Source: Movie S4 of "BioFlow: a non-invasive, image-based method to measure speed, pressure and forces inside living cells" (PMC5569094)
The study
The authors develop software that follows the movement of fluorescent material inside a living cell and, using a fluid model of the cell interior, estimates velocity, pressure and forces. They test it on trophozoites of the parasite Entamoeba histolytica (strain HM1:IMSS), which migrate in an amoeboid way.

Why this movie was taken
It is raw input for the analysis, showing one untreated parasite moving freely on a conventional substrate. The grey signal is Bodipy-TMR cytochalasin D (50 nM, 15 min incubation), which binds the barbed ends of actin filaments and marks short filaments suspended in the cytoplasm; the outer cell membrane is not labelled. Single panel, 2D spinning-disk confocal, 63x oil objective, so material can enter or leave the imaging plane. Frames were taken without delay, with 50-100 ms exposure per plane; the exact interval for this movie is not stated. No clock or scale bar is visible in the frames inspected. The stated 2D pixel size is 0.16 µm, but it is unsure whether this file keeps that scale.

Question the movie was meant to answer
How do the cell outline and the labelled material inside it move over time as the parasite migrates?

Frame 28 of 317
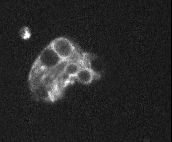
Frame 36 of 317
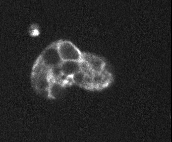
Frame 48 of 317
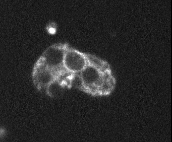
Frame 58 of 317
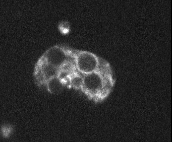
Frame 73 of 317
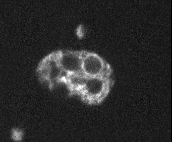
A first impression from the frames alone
Each of the four main fronts opens where a large round compartment already abuts the margin. Frames: a round compartment lies against the future front in frames 10-19 before the first lobe. The rimmed body sits under the upper flank at 64-73 before the second. A large and a small vacuole are squeezed along the smooth flank at 136-154 before the third bleb at 163. A vacuole touches the flank opposite the tail cluster at 253-262 before the fourth. The notes treat vacuoles mainly as cargo following granular cytoplasm, but here contact often comes first. Inference: a tense body pressed on the cortex could thin it, concentrate stress or block cortical repair. Alternatively, slow flow toward an already weak patch could carry the vacuole there first. Counterexamples are visible: the lower-flank bleb near 200 and the waist bulge near 253 start without a large body directly beneath, and some vacuoles touch the margin without any opening. The cell is crowded, so chance contact is likely and needs a null model.

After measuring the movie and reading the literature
Vacuoles near new amoeba fronts: mostly crowding
In one crawling Entamoeba cell a round compartment lay near all four main sites where a lobe opened, but across eleven openings this was no commoner than chance, and in the three of four main openings that could be timed the labelled edge moved before the compartment did.

Limits first. This is one cell in one plane, with four main openings and no membrane label. No test of cause was possible.

The first reader saw that each main lobe opened where a large round compartment already lay against the edge, and suggested that a tense body might weaken the cortex. A compartment does lie close inside 4 of 4 main sites, and these openings match the four events marked in the paper's Fig. 2. Contact right up to opening is clear in only 2 of 4: before event 2 the rimmed body leaves the plane, and before event 4 a labelled band widens between vacuole and edge.

The reader asked for a null model. I ranked the distance from each opening to the nearest detected compartment against all convex edge points of the same frames. Over 11 onsets the openings sit at the 49th percentile, where chance gives 50 (p=0.41). The same test would almost always have found a preference for the nearest 30% of edge, and in 93% of simulations one for the nearest half. The four main sites alone are somewhat nearer (31st percentile, p=0.055), mostly 6-12 frames before opening. That goes against my reading, but it rests on four events with lags inspected afterwards.

Order of movement was measured for 3 of 4 main openings. At a 2 px threshold the labelled front moves first in all three: frame 20 against 23, 157 against 164, and 251-253 against 259. At 1 px the lead is small or absent on two axes. In event 4 the vacuole edge also came outward at 244-250, perhaps as it entered the plane; this would fit slow flow toward a weak patch. In event 3 a haze grows outside an intact bright band while the vacuole stays still. Rim label dims at none of the four sites, although it does not gauge cortex thickness.

In S8's lower cell, by eye, 2 of 4 openings occur beside the large ringed body and 2 of 4 far from it. S9 is a latrunculin-treated cell and is no control.

The source paper already says that vesicles and organelles seem dragged passively and that the cortex breaks locally. All six figures were opened; none plots compartment position. The nearest siting paper I opened explains Dictyostelium bleb sites by contour shape.

I conclude, for this cell only, that crowding and passive carriage are the most likely explanation (inference, about 70%). A weak predisposing effect in main openings remains possible. The same ranking in 3D, over many cells, would decide.

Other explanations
(a) Tense body thins or stresses the cortex: about 8%. For: compartment near 4 of 4 main sites; p=0.055; ringed body fills bleb 2. Against: front moves first in 3 of 3 measurable; rim label does not dim at any of 4 sites; long harmless contacts (event 3 vacuole over 20 frames, upper-right vacuole 240-258). Static contact could still weaken cortex without moving, and this label does not gauge cortex thickness.

(b) Slow flow brings compartments to an already weak patch: about 12%. For: nearness stronger earlier; event 4 vacuole edge comes outward at 244-250 before most front movement. Against: in-plane gaps at 1, 3 and 4 widen in the last frames; that event 4 approach may be the vacuole entering the plane.

(c) Hidden out-of-plane contact: about 10% as the main driver. It limits event 2 most. Neither supported nor excluded with one plane.

(d) Contour-geometry siting, as in Dictyostelium: untested here. The four main sites are convex or flat by eye, which does not favour a preference for concave margin.

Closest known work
PMC5569094 (source; opened): same movie, passive dragging of vesicles stated as an impression, pressure-driven local cortex breakage. Differs: no test of where compartments lie before opening.
PMC5532237 (opened in passages): nearest paper on siting; Dictyostelium bleb sites predicted from contour geometry. No organelle role in the passages read.
PMC9337749 (opened in passages): bleb review, cites rapid pressure equilibration in E. histolytica; no vacuole-contact mechanism in the passages read.
PMC5986921 (opened in passages): actin-coated vacuoles and macropinosomes in E. histolytica, a likely identity for ringed compartments.
Not opened, search entry only: PMC9037949 (cortex rupture, Dictyostelium), PMC6391022 (cytoplasm inflow into blebs).
Left as new: only a small one-cell ranking test that does not support contact-triggered opening. Searches: checks, open papers only.

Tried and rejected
My first draft called S9's early part pre-drug; Fig. 6a shows this is wrong. It also said all gaps widen before opening and that event 4's vacuole was still throughout; at 244-250 its edge in fact moved outward. It gave ten onsets; the eleventh (tip 201) is now included. First mask cut off vacuoles at the margin and was replaced. Spots under 4.2 px were dropped as granules or edge effects. Event 2 could not be timed (debris, loss of focus). Rim brightening as a general precursor rejected: mixed at minor sites and two measures disagree at event 2. Physical scale was not used.

